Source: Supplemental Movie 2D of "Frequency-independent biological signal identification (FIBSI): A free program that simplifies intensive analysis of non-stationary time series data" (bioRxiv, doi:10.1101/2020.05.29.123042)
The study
The authors wrote a program that detects events in noisy time series. One of their tests uses fluorescence time-lapses of the intestine in living zebrafish larvae, unfed or fed.

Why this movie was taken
It is one of two examples of fed larvae; three other movies show unfed larvae. Wild-type AB larvae were fed live paramecia for 2 h at 6 days post-fertilization, then bathed in Nile Red for 2-4 h at 7 days, anaesthetised with tricaine, embedded in agarose and imaged by confocal microscopy (10X) at 22 °C. Red is Nile Red, used as a contrast agent to outline the intestinal tract; it is not a calcium or muscle reporter. Brightness at a fixed spot can change as the gut widens, closes or moves. Single panel, no labels, clock or scale bar. The caption gives 0.592 s per frame, played at 30 frames/s; many file frames are duplicates, so elapsed time is uncertain. Acquisition was 1.406 µm/pixel, but the exported movie's scale is not stated.

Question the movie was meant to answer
How does the intestine of a fed larva move over time, and does the movement differ along its length?

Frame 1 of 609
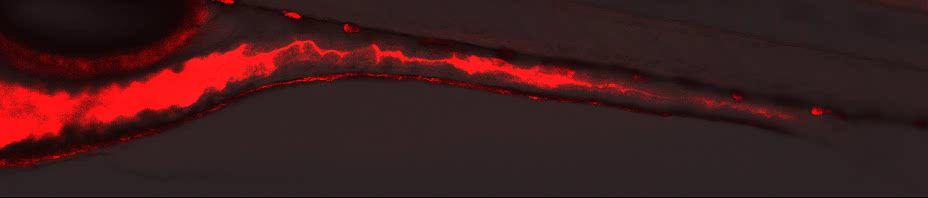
The intestine of this 7-day larva is a muscular tube running from the wide bulb beneath the swim bladder, through the mid-intestine, to the narrow distal gut near the vent. Folded epithelium lines the lumen, wrapped by circular and longitudinal smooth muscle. In zebrafish larvae generally, enteric neurons and interstitial cells of Cajal pattern muscle contractions, with waves often travelling toward the mouth in the anterior gut, which mixes food, and toward the vent farther back, which propels it (PMC7859111, PMC11611181). The experiment asks how these movements differ along a fed gut; tricaine, which acts preferentially on neural voltage-gated sodium channels (PMC4121177), may dampen the neural share.

At this moment the bulb is widely open, its lumen broadly filled with Nile Red apart from a faint oblique crease beneath the swim bladder, and the epithelial folds give that filling a scalloped edge. Just behind it, in the close-up, the filling ends abruptly and continues as a thin strand along the dorsal side, next to fainter, grainy material. The lumen here is probably narrowed by folds or a contraction, or occupied by contents that take up little dye, perhaps food remains. Farther back the lumen widens modestly, then tapers to a thread. A single frame cannot separate active contraction from resting shape, so this is the baseline.

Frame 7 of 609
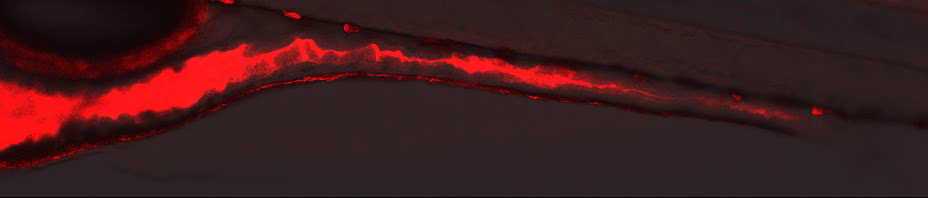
The wall of the bulb is closing in at one place, beneath the swim bladder, where the lumen narrows to a neck. Over these few recorded frames the ventral epithelium at the neck and just behind it rises toward the dorsal wall, and the dim oblique band across the dye-filled lumen sharpens into a cleft, mostly in the last step. The bulb in front stays wide, so the narrowing is local. Circular muscle is probably tightening there and pressing the folds inward, which would partly separate the contents and stir them. A fold tilting into the optical plane could look similar, and the neck has not clearly travelled, so I cannot call this a wave yet.

Farther back, the dye-filled recess dorsally behind the bulb thickens slightly. Near the vent, the head-side end of the terminal dye fades first, so the filled pocket now begins nearer the vent. That is what a narrowing moving tailward would do, but the shift is still small.

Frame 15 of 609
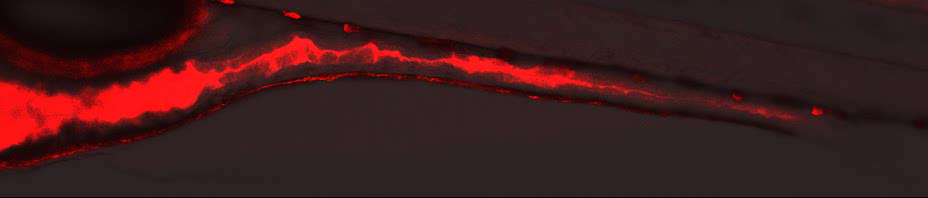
A ring of closure is now moving toward the head through the rear of the bulb. Dorsal and ventral epithelium come together at the bulb's back end, and the abrupt end of the wide lumen steps forward at each new image, leaving only a thin dye strand between the folds. The skin and the dorsal spots stay put, so the gut itself is moving, not the larva drifting. This fits a retrograde contraction: circular muscle probably tightens in sequence, pushing contents back into the bulb, where they would be mixed and held longer. By the end, the strand thickens slightly toward the mid-intestine, perhaps early relaxation behind the wave.

The neck beneath the swim bladder has meanwhile moved headward too, its narrowest point passing into the wide front of the bulb as it weakens. It was therefore probably the preceding headward wave, with the new one following behind it. The grainy lobes behind the bulb move with the wall, favouring epithelial folds over the food remains I suggested at first. The mid-intestine barely changes, while near the vent the front of the terminal pocket creeps slightly farther tailward.

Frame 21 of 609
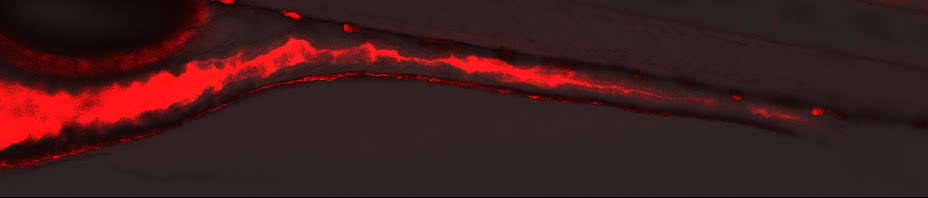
The gut just behind the bulb is relaxing and reopening after the closure passed through it. The thin dye strand that had connected the bulb to the mid-intestine widens step by step, and the opposed epithelial folds draw apart into separate lobes with dye filling the crevices between them. The abrupt end of the bulb becomes a gradual taper, while its ventral wall stays raised and its steep rear shoulder flattens toward the head. Reopening behind a narrowing that has moved headward supports the retrograde contraction I proposed: circular muscle probably relaxes in the same sequence in which it tightened. Some bulb contents probably flow back through the reopened passage, which would mix food, although dye alone cannot show how much moves.

Near the vent, the lumen closes just ahead of the terminal pocket. The dim gap pushes the pocket's head-side edge tailward, continuing the shift seen since the start, so this is probably the end of a slow antegrade contraction that began before the recording. The mid-intestine keeps nearly the same shape.

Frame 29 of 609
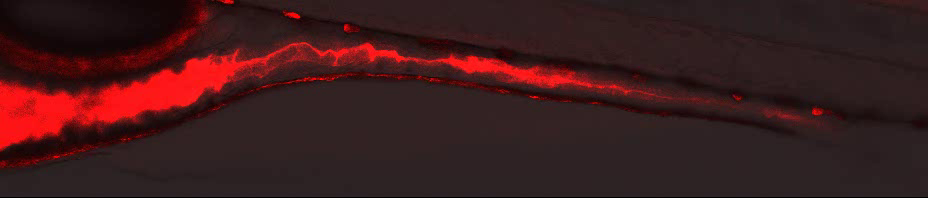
The gut just behind the bulb has closed again, but this closure is pressing the other way, toward the tail. Its broad dye-filled passage collapses early in the interval to a thin dorsal strand, with grainy epithelial folds occupying the former lumen and fine dye lines in the crevices between them. The rear of the bulb then begins to refill from its head side while the stretch behind stays closed, and dye gathers beneath the dorsal spots, where the mid-intestine starts. Circular muscle has probably tightened at the bulb's tail end and is squeezing contents into the mid-intestine, the likely start of an antegrade wave. Folds swinging into the optical plane could exaggerate the collapse, but would not explain the gathering of dye behind it.

The rest of the mid-intestine keeps its form. Near the vent, the gap moves a little farther tailward and the terminal pocket shrinks and dims as it arrives, completing the earlier tailward movement there without visible expulsion.

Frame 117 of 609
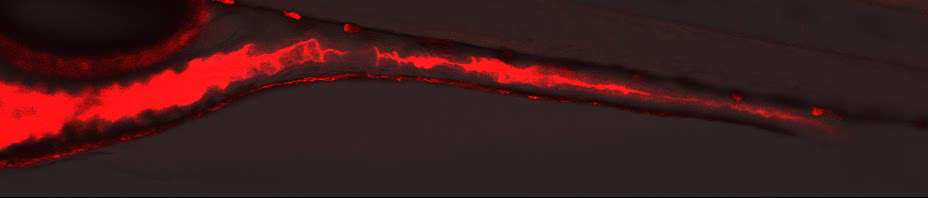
The gut has been sending contractions both ways from the junction behind the bulb. Since the last note the rear of the bulb has closed near frames 45, 73 and 95, each time toward the head. The first of these ran the whole length of the bulb and pinched it beneath the swim bladder by about frame 60. Circular muscle probably tightens and relaxes in sequence, churning the food.

The closure that was starting behind the bulb became a clear antegrade wave. The lumen broke beneath the dorsal spots near frame 35, and a thick plug of dye was pushed through the mid-intestine, the closed stretch behind it advancing tailward until it reached the distal gut near frame 90. As it passed, the distal thread joined the terminal pocket and dye spread toward the vent, so contents were probably delivered there, without visible expulsion.

A second such wave is now beginning. The bulb's tail end has closed, the strand beneath the dorsal spots has broken again, and fresh dye has entered the front of the mid-intestine.

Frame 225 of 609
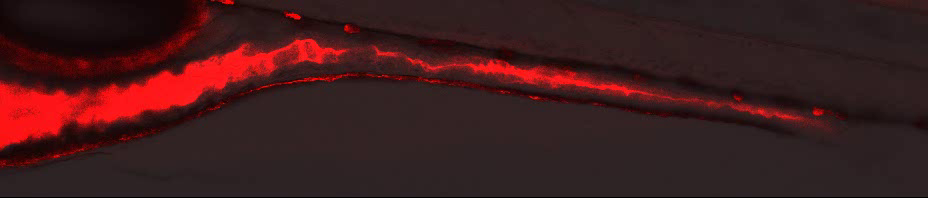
The back of the bulb is still contracting in the same rhythm, with no sign that this fed gut is tiring: closures follow one another every 26-32 recorded frames, all moving headward. In the latest cycle, folds under the rear of the swim bladder close abruptly, squeezing a broad lumen to a thin strand, then draw apart more gradually. The tail-side stretch reopens while the head-side stretch is still narrowed. That order fits a headward wave of circular muscle contraction and relaxation that churns food.

The mid-intestine follows a slower, tailward rhythm, about one wave to three bulb closures. The wave that was starting at the last note swept its dye through the mid-intestine and into the distal gut by about frame 170, leaving the front as a thin strand and the terminal pocket fuller than before. Another began near frame 200: a small swelling crossed the front of the mid-intestine, which then narrowed to a wavy strand, while the lumen beyond stayed broad. Circular muscle is probably propelling content in these waves, though this one carries less. No expulsion appears.

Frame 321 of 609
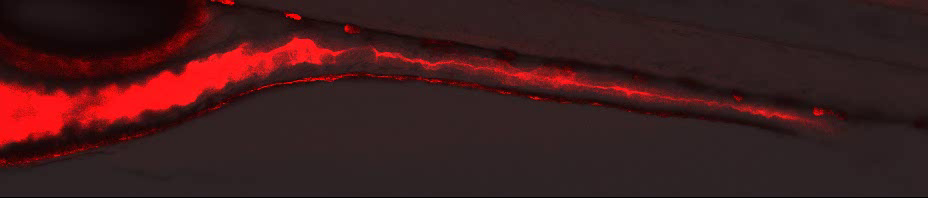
The rear of the bulb has grown much quieter. One more strong headward closure came near frame 245, a weaker one near 275 and a faint one near 305-309. By now the lumen stays broadly open and the ventral folds only press in slightly, though the weak closures still ran headward. Circular muscle there is probably contracting less strongly, so mixing should be weaker too. A quiet phase or prolonged anaesthesia could explain it; a focus change is less likely, because the dorsal skin spots keep their brightness.

The tailward waves continue. The one under way at the last note passed through the distal gut and opened a brief gap ahead of the terminal pocket near frame 265. The next began near frame 281, when the passage beneath the dorsal spots closed, and its slender swelling has moved down the mid-intestine. Behind it the broad filling is reduced mostly to a thin, wavy strand with a faint haze, the area of bright filling falling by almost half. Transport is probably clearing the mid-intestine faster than the bulb refills it. No expulsion is visible.

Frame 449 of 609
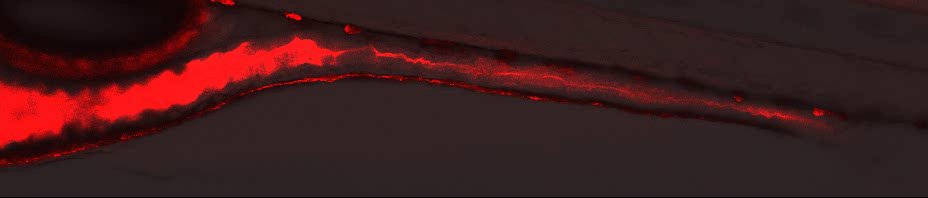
The mid-intestine has lost most of its remaining lumen filling and is now nearly collapsed. The wide, dye-filled stretch seen earlier has become fine line segments within a dim, grainy band. The line is probably the residual lumen between touching folds, and the band on either side is probably lightly stained epithelium, so the haze I noted last time may be wall more than contents.

Weak tailward waves still cross this segment. The previous one reached the distal gut and pushed the gap ahead of the terminal pocket tailward near frame 350, before the gap partly closed again. After a longer pause than before, the passage behind the bulb closed near frame 413, and a slender swelling moved down the front of the mid-intestine and faded by about frame 435. Circular muscle is therefore probably still propelling, but with little content left to carry.

The bulb stays broadly open, with no headward closure in this interval, so its quiet state is more than a brief pause. The distal thread has faded toward its front, while the terminal pocket keeps most of its dye. I see no expulsion.

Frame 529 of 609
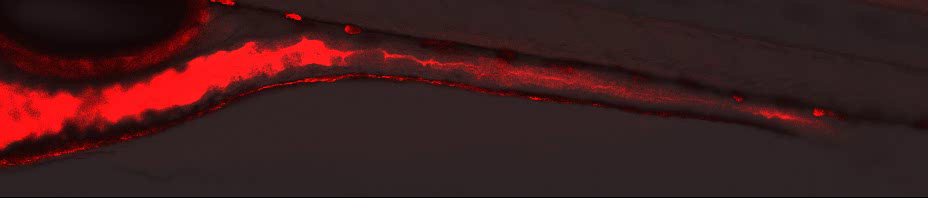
The tail end of the bulb has closed strongly once, and this closure travelled toward the vent. Near frame 489 ventral folds pressed into the rear lumen. The narrowing then moved tailward through the bulb's last stretch, which refilled behind it from the head side, and the lumen broke beneath the dorsal spots. A thickened stretch of dye entered the front of the mid-intestine, shifted tailward, shortened to a spot and faded into haze by about frame 525. Circular muscle is probably squeezing a little residual content tailward.

Headward churning has not returned. The bulb beneath the swim bladder shows only shallow, isolated dimming, so the two directions of contraction can occur separately: mixing is nearly silent while transport continues.

Near the vent, the preceding tailward wave arrived as a dark gap that pushed the front of the terminal pocket tailward until about frame 490. The gap has since partly closed but remains wider than before, without visible expulsion.

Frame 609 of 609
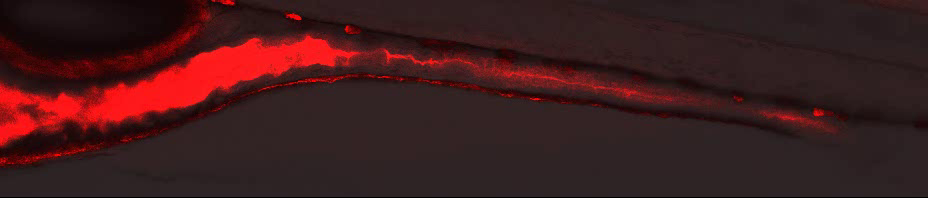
The fed gut is again sending contractions both ways from the junction behind the bulb. Strong headward closures have returned to the bulb: one crossed its rear near frames 555-563, and a second started at the tail end near frame 587 and ran on beneath the swim bladder. There the folds close almost completely near frame 600, leaving dim, patchy contents, then part gradually from the tail side, with reopening incomplete at the end. Sequential tightening and relaxation of circular muscle probably drives these retrograde waves and churns the food.

Between the two, a closure moves tailward through the bulb's tail end. A swollen stretch of dye gathers at the front of the mid-intestine, moves tailward, stretches out, shrinks to a spot and fades, leaving a thin residual lumen. It is far bulkier than the last few, so the antegrade wave again carries visible content, though pattern generation by enteric neurons or interstitial cells cannot be told from this dye.

The terminal pocket keeps a reduced filling behind the persistent gap, without visible expulsion. Movement thus differs along the gut: mixing in front, transport behind.

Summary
This fed larval gut works as a mixing chamber joined to a transport tube, with contractions leaving the junction behind the bulb in both directions. Circular muscle, probably tightening in sequence, closes the folded wall at the bulb's rear, and the closure moves headward, returning contents to the bulb. Nine strong closures passed the rear of the swim bladder from about frame 17 to 245, every 22-34 frames. They faded by about 309 and returned near 561 and 593, so fatigue or steadily deepening anaesthesia alone fits poorly.

Slower tailward waves start near frames 33, 109, 200, 281, 413, 497 and 575, and the end of an earlier one is already under way at the start. They push dye through the mid-intestine and most can be followed to the terminal pocket. They continue while the bulb is quiet, after one longer gap. The mid-intestine stays broadly filled through frame 225, is narrow by 321 and nearly collapsed by 449. No expulsion appears. If every file frame is one 0.592 s acquisition, the two rhythms are about 17 s and 53 s; duplicated frames would shorten them.

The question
The movie answers the question for this larva. Movement clearly differs along the length: the bulb shows mainly headward waves, the mid-intestine and distal gut tailward ones, about three bulb closures to each tailward wave while both are active. Bulb closures cross the rear of the bulb at variable but usually higher speed than the tailward waves, which take roughly 55 frames from the junction to the distal gut. This matches the regional pattern described in other 7-day larvae (PMC11611181).

Rhythm also changes over time: headward waves go from strong to nearly absent to strong again. The volume moved, the exact times in seconds and any effect of feeding remain unresolved. The other fed larva also shows tailward waves and a bout of headward ones that stops, and an unfed larva I examined has tailward waves too, but a few animals cannot show what feeding changes.

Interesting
1. The bulb's rear shows no strong headward closure for roughly 245 frames, while tailward waves still start at its tail end. The two directions may therefore be controlled separately, through enteric or pacemaker mechanisms. I am confident of the pause, not of its cause. Longer recordings with calcium reporters in smooth muscle, enteric neurons and interstitial cells, at several tricaine doses, would test this.

2. Tailward waves carry bulky dye early, little while the bulb is quiet, and a bulky swelling again at the end, after headward closures resume. Transport may outpace supply from the bulb when mixing stops, though this is one sequence in one animal and sustained tone could also keep the mid-intestine narrow. Volumetric imaging of an inert luminal tracer, with and without a muscle relaxant, would separate these.

3. The gap ahead of the terminal pocket opens and pushes tailward as waves arrive (frames 5-25, 329-353 and 449-489), then partly closes again. It is better explained by arriving antegrade waves than by an independent sphincter, although contents still stop before the vent. My confidence in what holds them there is low. Fast volumetric imaging with labelled smooth muscle, continued through defecation, would test it.

